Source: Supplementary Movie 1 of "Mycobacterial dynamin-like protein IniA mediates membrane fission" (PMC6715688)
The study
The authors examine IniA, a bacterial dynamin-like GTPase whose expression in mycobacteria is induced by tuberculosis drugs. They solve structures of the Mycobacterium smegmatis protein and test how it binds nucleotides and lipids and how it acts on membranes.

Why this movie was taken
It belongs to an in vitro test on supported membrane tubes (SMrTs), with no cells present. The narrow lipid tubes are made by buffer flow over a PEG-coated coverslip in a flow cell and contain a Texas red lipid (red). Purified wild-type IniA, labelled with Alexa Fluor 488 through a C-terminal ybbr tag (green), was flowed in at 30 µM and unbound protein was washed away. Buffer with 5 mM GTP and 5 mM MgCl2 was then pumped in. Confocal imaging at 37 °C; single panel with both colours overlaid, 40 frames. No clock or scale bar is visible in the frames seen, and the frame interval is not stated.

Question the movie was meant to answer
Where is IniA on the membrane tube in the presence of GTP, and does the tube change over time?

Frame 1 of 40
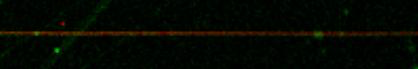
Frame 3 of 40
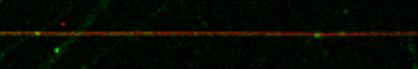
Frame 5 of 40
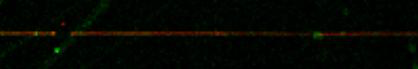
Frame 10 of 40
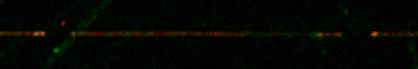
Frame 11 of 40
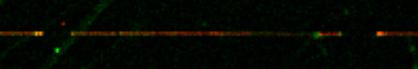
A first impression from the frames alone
Cuts, pinned ends and IniA clusters seem to line up with oblique IniA tracks crossing the tube. The notes treat the oblique signal as one off-tube streak, but the sheets show several faint, roughly parallel IniA-positive tracks with no visible Texas red. The brightest crosses the tube close to the right edge of the first gap, an end that never moves. A fainter one points to the left cluster, where the left tip stops. Another, visible in frames 3, 12, 25 and 39, passes near the third cut. A short one runs into the strong cluster (clearest in frames 27 to 39). Inference: the cut sites and stable ends may be set by contact with a surface track, which would pin the tube, concentrate tension or supply IniA, rather than by random assembly of IniA on a uniform tube. The tracks could be residue of earlier tubes, flow marks, or lipid too sparse to see. The faint tracks are near noise and some overlap could be chance.

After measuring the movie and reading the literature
Protein streaks do not explain the tube cuts
Faint lines of IniA on the glass really do cross the one lipid tube filmed, and two of its bright IniA clusters sit on such crossings, but none of the three breaks began within 12 pixels (about 4 µm) of a crossing, no closer than chance would give.

IniA is a bacterial dynamin-like protein that cuts lipid tubes when given GTP. In this movie one tube breaks at three places. The first reader noticed oblique lines of IniA on the glass and proposed that their crossings with the tube set the cuts, the fixed ends and the IniA clusters.

First, what cannot be settled here: there is one tube, three cuts and no other movie. The decisive test, many tubes with and without lines and freely floating tubes, cannot be run.

The lines are real. Averaging green shows four tracks crossing the tube near x = 36, 77, 130 and 314, with no lipid signal separable from bleed-through. The authors' Fig. 6b shows them without comment.

The cuts do not follow the lines. Their centres lie 13.5, 12.5 and 36.5 px from the nearest crossing, about 4, 4 and 12 µm; 0 of 3 fall within 12 px, and random positions do as well 18% of the time. Fixed ends are also not closer than chance by the stricter test. In a Supplementary Fig. 5c panel with GTP, a green-only line crosses a tube that is intact there, while its arrowed end is far away. A nucleotide-free panel also shows uncut crossing.

The clusters are less clear. A threshold search finds four early peaks, three within 5 px of a crossing (P = 0.003-0.008). One of these is just track and tube adding up. Of the remaining three, two sit on crossings and far exceed the track's own signal, but only two of four crossings have one, and adding a fifth streak weakens another test to P = 0.07-0.08. The still panels show no obvious cluster at their crossings. The left end retracts and stops at one cluster. Anchoring is a possibility, not a result.

The origin of the lines is untested. Similar assays report tubes adhering to glass defects that resisted PEG, where protein could also stick (inference). The path vacated at gap 2 gains a faint IniA line, but most of that is general brightening, the normalised rise is modest, and gap 1 shows no clean onset.

The nearest opened paper, on Drp1, found that floating tubes are cut too. A referee asked whether background sticking could rupture these tubes; the authors did not test it.

Conclusion: tracks confirmed; two clusters lie on crossings on one tube; cut placement by crossings not supported.

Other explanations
(a) Crossings set cut sites by pinning, tension or IniA supply: about 6%. For: cut 1's fixed end is 7.5 px from the centre of T2, near its flank. Against: 0 of 3 cuts within 12 px, P = 0.11-0.29; cut 2 has no crossing within 30 px; T4, under a strong cluster, gave no cut; the crossing in Supp. Fig. 5c with GTP is uncut, as is the apo one.
(b) Crossings anchor the tube and gather IniA (clusters only): about 25%. For: 2 of 3 non-additive clusters, both far above additive signal; left tip stops at one. Against: T3 has none (2 of 4 crossings), x 342 has no crossing, no obvious cluster at the crossings in the two still panels, P = 0.07-0.08 with the fifth streak.
(c) Cluster match is chance: about 25%; the search was objective but the question was chosen after looking, on one tube.
(d) Thin tracks are footprints of earlier tubes: about 35%; concerns origin and is compatible with the best explanation. For: gap 2's vacated path gains a lipid-poor line. Against: normalised rise is modest, gap 1 does not show a clean onset, T2 is too broad, and a thin remaining tether is possible.
(e) Cuts depend on IniA and GTP on the tube (paper's reading): compatible. For: nucleotide and mutant controls. Against puncta marking every site: cuts 1 and 3 arise 14.5 and 39.5 px from the nearest early peak; cut 2 is 8.5 px away.

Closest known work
Nearest: PMC6286342 (Drp1; passages opened): same PEG8000 tube assay; tubes adhere to glass defects that resisted PEGylation, and floating tubes are also severed, 'implying that their surface-attachment has little influence on Drp1's fission capacity'. Same: surface adhesion of tubes. Differs: Drp1, no protein-marked tracks in the passages read. PMC6281616 (EHD1; passages opened): same adhesion statement. PMC5576516 (passages opened): protein scaffold as a lipid barrier, with tension to rupture on tube elongation; differs: BAR scaffolds on pulled tubes. PMC12778047 seen as abstract only. Dar 2015 and 2017 seen only as references. Left as new: only that 2 of 3 non-additive IniA clusters on one tube lie on surface-track crossings.

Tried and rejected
Crossings set cut sites: distances at chance, and a with-GTP crossing is uncut. Tracks as noise: rejected, they recur in separate averages and in Fig. 6b. Tracks lipid-positive: faint red not separable from bleed-through. Clusters as optical addition: accepted for T2 and T3, rejected for T1 and T4. Objective peak search: supports clusters near crossings, 3 of 4, or 2 of 3 after removing the additive one. Gap 2 trail as codec ringing: unlikely, as most columns lie in one block without tube and other rows are null, but not excluded. Growth of the trail: mostly general brightening; the remaining rise is modest. Gap 1 gives no clean onset.

